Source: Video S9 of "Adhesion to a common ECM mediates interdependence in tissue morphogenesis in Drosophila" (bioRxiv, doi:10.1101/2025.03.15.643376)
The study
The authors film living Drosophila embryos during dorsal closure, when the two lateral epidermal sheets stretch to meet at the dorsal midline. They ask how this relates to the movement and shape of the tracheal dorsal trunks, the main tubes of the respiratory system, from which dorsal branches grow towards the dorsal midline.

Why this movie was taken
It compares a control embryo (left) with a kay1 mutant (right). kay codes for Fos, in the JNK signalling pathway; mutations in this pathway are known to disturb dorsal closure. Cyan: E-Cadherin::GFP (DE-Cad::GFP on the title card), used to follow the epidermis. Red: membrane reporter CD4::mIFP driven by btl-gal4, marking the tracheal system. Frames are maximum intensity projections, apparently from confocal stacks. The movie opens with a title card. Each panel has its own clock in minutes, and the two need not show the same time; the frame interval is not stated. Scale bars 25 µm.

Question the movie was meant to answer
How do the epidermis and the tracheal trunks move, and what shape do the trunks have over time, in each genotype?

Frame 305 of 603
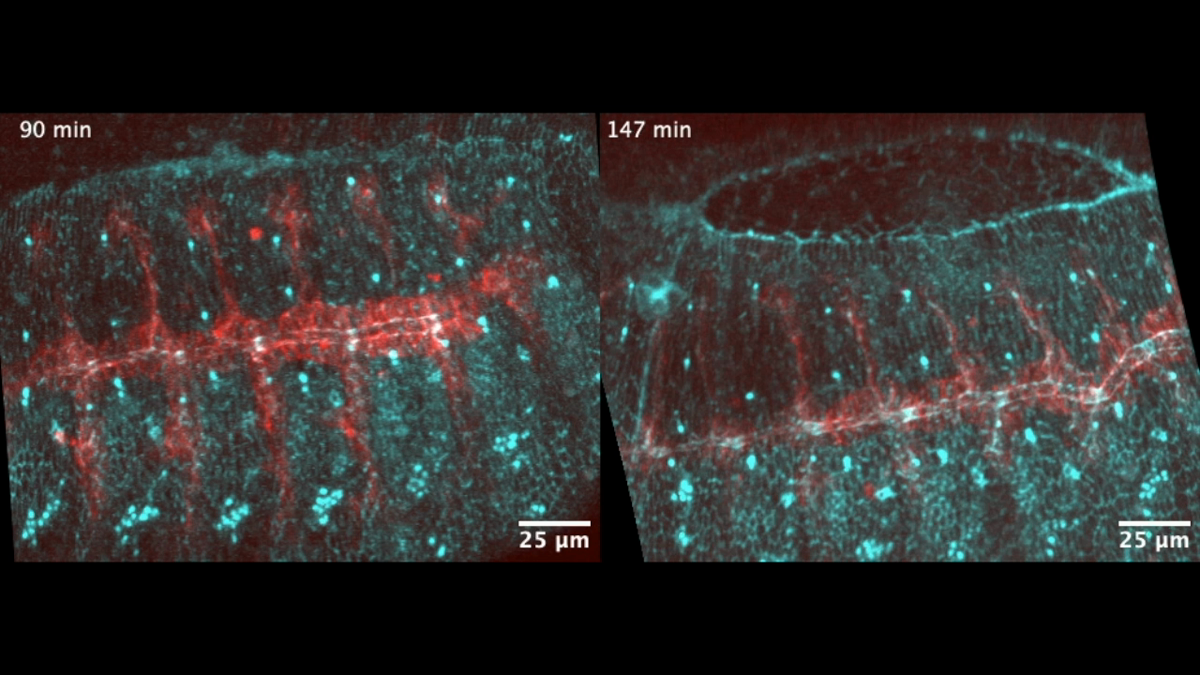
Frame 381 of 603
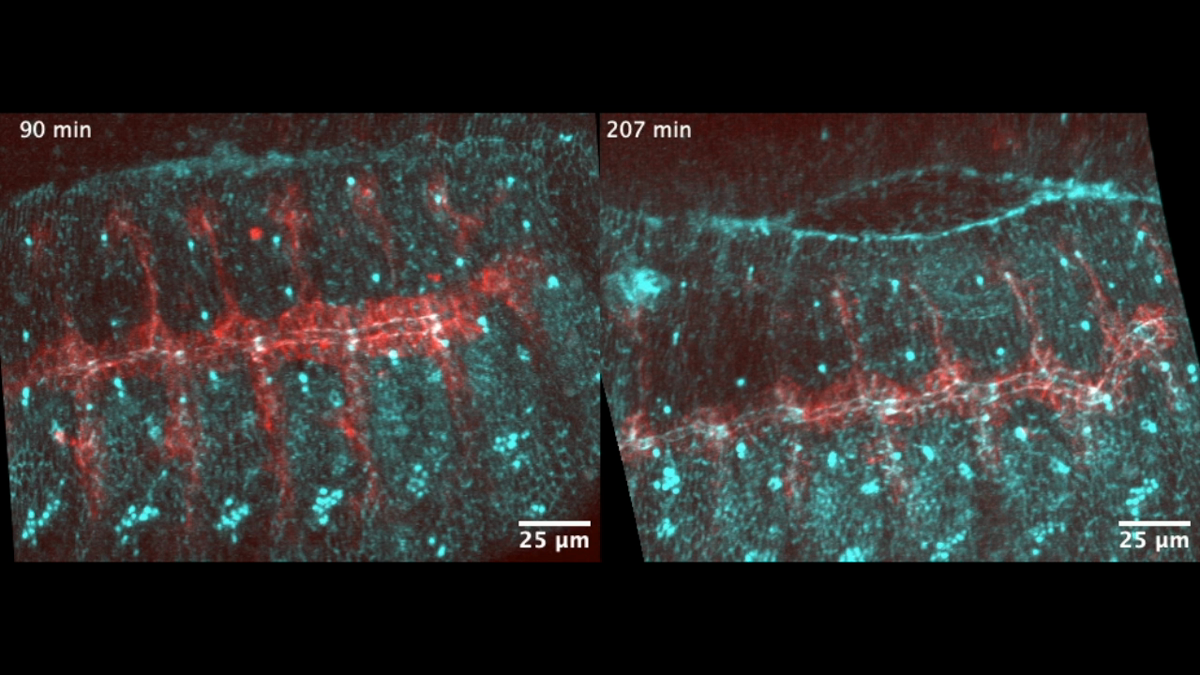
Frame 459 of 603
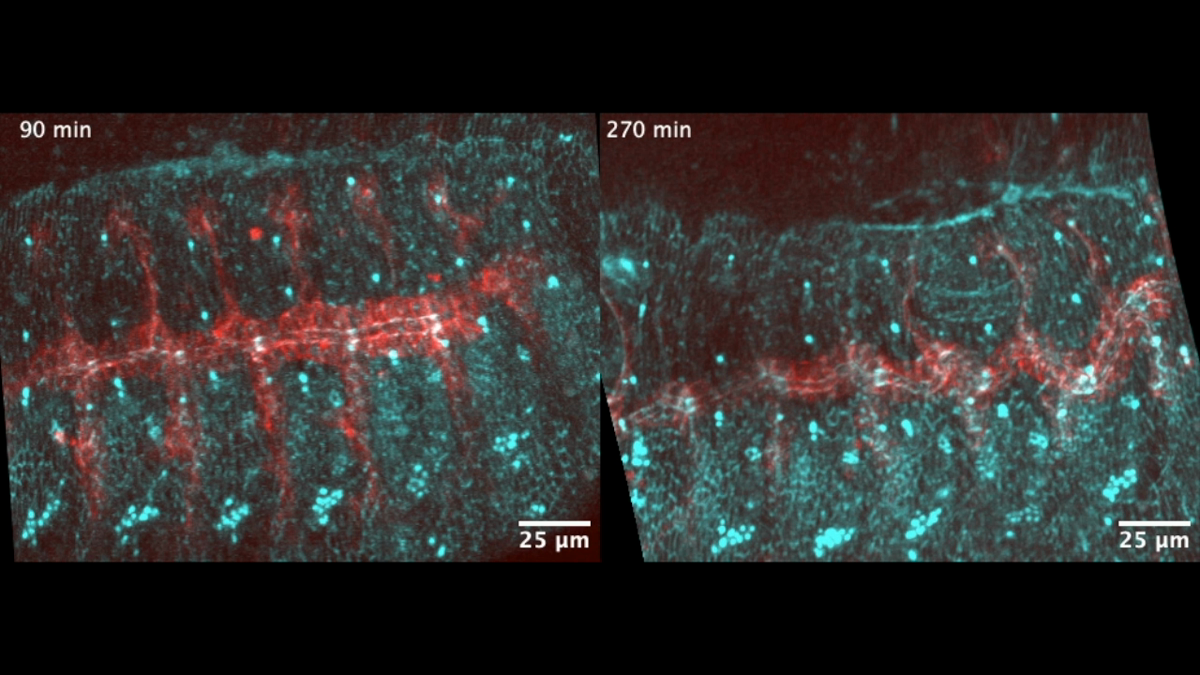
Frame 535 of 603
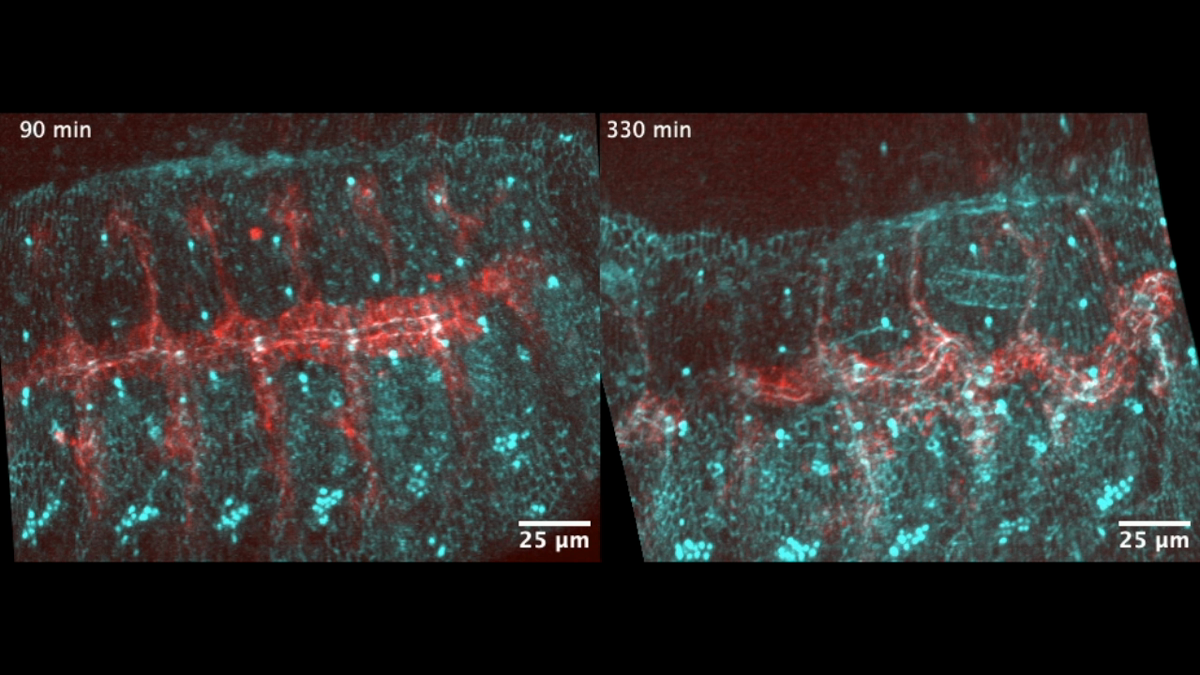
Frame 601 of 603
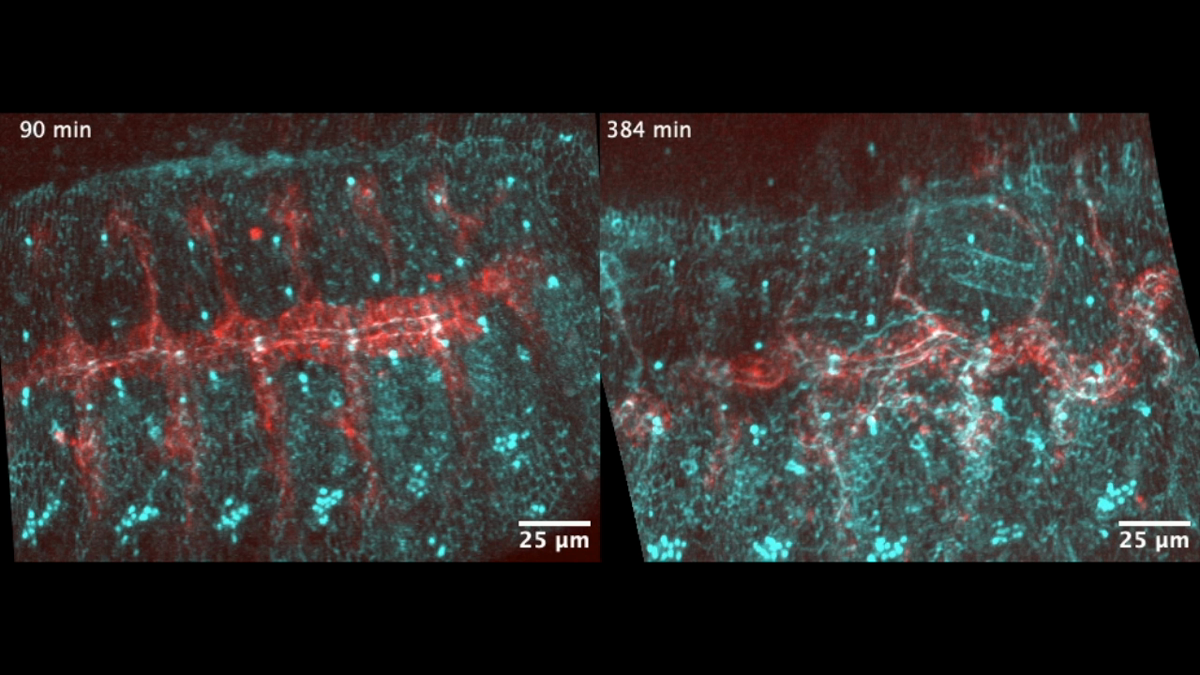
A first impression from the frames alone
Parallel E-Cadherin lines along the body axis lie between two dorsal branches that bow apart around them. Seen: from about 192 min, faint curved lines appear between two dorsal branches. By 300-384 min they are three or four roughly parallel lines running along the body axis, across the usual direction of flank stretch. The flanking branches kink or bow outward, so the patch looks rounded. The notes mention the bowed branch but not the lines. Inference: a deeper tube or gut loop (hindgut, midgut or Malpighian tubule) may be bulging against the flank, or epidermal cells may have reoriented after stretch was lost. If an organ is pressing outward, internal crowding could help to bend the branches and trunk, separately from lost epidermal pull. A focus shift revealing an organ that was always there is a plain alternative.

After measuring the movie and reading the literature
Lines between bowed airways are probably the hindgut
In one kay mutant fly embryo, the parallel lines between two bowed airway branches lie in a structure moving independently beneath the skin, probably the normal looped hindgut, and whether it pushes the branches apart is untested.

What cannot be tested comes first. There is one kay embryo, no depth information, no gut marker and no age-matched control, since the control film stops at 90 min. The organ's identity and any push on the airways are therefore inferences.

The lines and the bowing are real in this embryo. A ridge measurement is at background in frames 297-345, then rises to 0.46-0.53 from frame 441, while two neighbouring intervals and three control patches stay at about 0.23-0.33. The branch pair widens from 33 to 52 um at its broadest, with a dip at frame 501, and both members end bent outward by about 10 um.

The lines do not behave as epidermis. Two bright epidermal puncta bracket them at nearly constant spacing, yet the lines slide ventrally, then dorsally, between them and turn by about 35 degrees. Rows of epidermal puncta turn only 5-7 degrees (from coordinates). Something beneath the skin is moving on its own.

It was probably in view from the start. A hook-shaped tube with two or three rows of E-Cadherin sits at the posterior end of the dorsal opening in the first frames. As the epidermis covers it, faint bands continue below the leading edge from about frame 241-265 into the later lines, weakest at 285-345. Shape and place fit the hindgut hook, known to rotate and elongate after germ band retraction. The strong pair could be lumen edges or boundary-cell rows.

The organ is not peculiar to kay: rounded bodies occupy a similar site in a Dad embryo, a deGradFP embryo and an Mmp2 embryo, seen with other reporters.

Does it push the branches? The interval with the organ widens while the next narrows. Several results speak against a push. In the deGradFP embryo an organ fills the interval without a comparable two-sided bow. A control branch curves strongly with no obvious organ. The anterior branch bows inward until frame 425 and the bases part early; the greatest bowing follows the plateau in line contrast, while the epidermis lengthens by 27-31%. I put wedging near 0.17 or below.

Figure 6F-G prints the lines without comment; the text explains wavy trunks by a growth mismatch. The first reader was right about the structure and about a deep organ as an option. The ordinary reading, a normal gut loop seen through the flank, is best supported.

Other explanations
(1) Epidermal cells reoriented after loss of stretch (0.04): against, relative sliding and turning, and normal vertical epidermal texture persists around the lines. (2) Another deep organ, midgut loop or Malpighian tubule (about 0.17): no gut marker; an arc at frames 145-265 may itself be a tubule. (3) Late visibility from a change of depth or focus of an organ already there (about 0.6 as the reason for the onset; compatible with the main explanation): the hook is visible from frame 121; not testable without z. (4) Bowing because the organ presses outward (about 0.17): for, 1 of 1 interval with lines widens while the next narrows. Against: in the deGradFP embryo an organ fills the interval without a comparable two-sided bow (by eye); a Figure 7A control branch curves strongly with no obvious organ in that channel; line contrast is near plateau by about frame 490 but the largest bowing is after 501; the anterior branch bows inward until 425; bases part early. The Dad embryo has no branches and cannot test it. (5) Bowing from trunk buckling, tip migration and lengthening of the epidermis (27-31%) without the organ: about 0.5, also untested. Remainder undecided.

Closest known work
Nearest: PMC11486408 (passages opened): wild-type hindgut is a hooked epithelial tube that rotates and elongates at stage 13, live imaged from the dorsal side. Same: organ and hook shape. Different: no trachea, no kay, earlier stage. PMC5997448 (passages opened): hindgut hook turns 90 degrees within 2 h by cell sliding; same organ, other question. PMC3977972 (passages opened): single rows of boundary cells with strong Crumbs divide the large intestine; a possible source of two strong lines, but E-Cad rows in this view were not shown in what I read. PMC13260368 (passages opened): published version of the source; no gut organ near the trunks mentioned in the passages found. Left as new: only the unproved coincidence, in 1 embryo, of the organ with a bowed branch pair.

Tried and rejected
Epidermal reorientation: rejected by motion relative to puncta. Noise or display effect: rejected, as neighbouring and control patches stay flat with the same index. An organ seen only in kay: rejected, rounded deep bodies occur in Dad, deGradFP and Mmp2 embryos. S9 control as age match: not usable, it stops at 90 min and is then held. Kay-specific laterality of the hook: not pursued, image orientation (mirrored or not) is unknown. Searches for gut pressure on dorsal branches found nothing specific, weak evidence of absence.

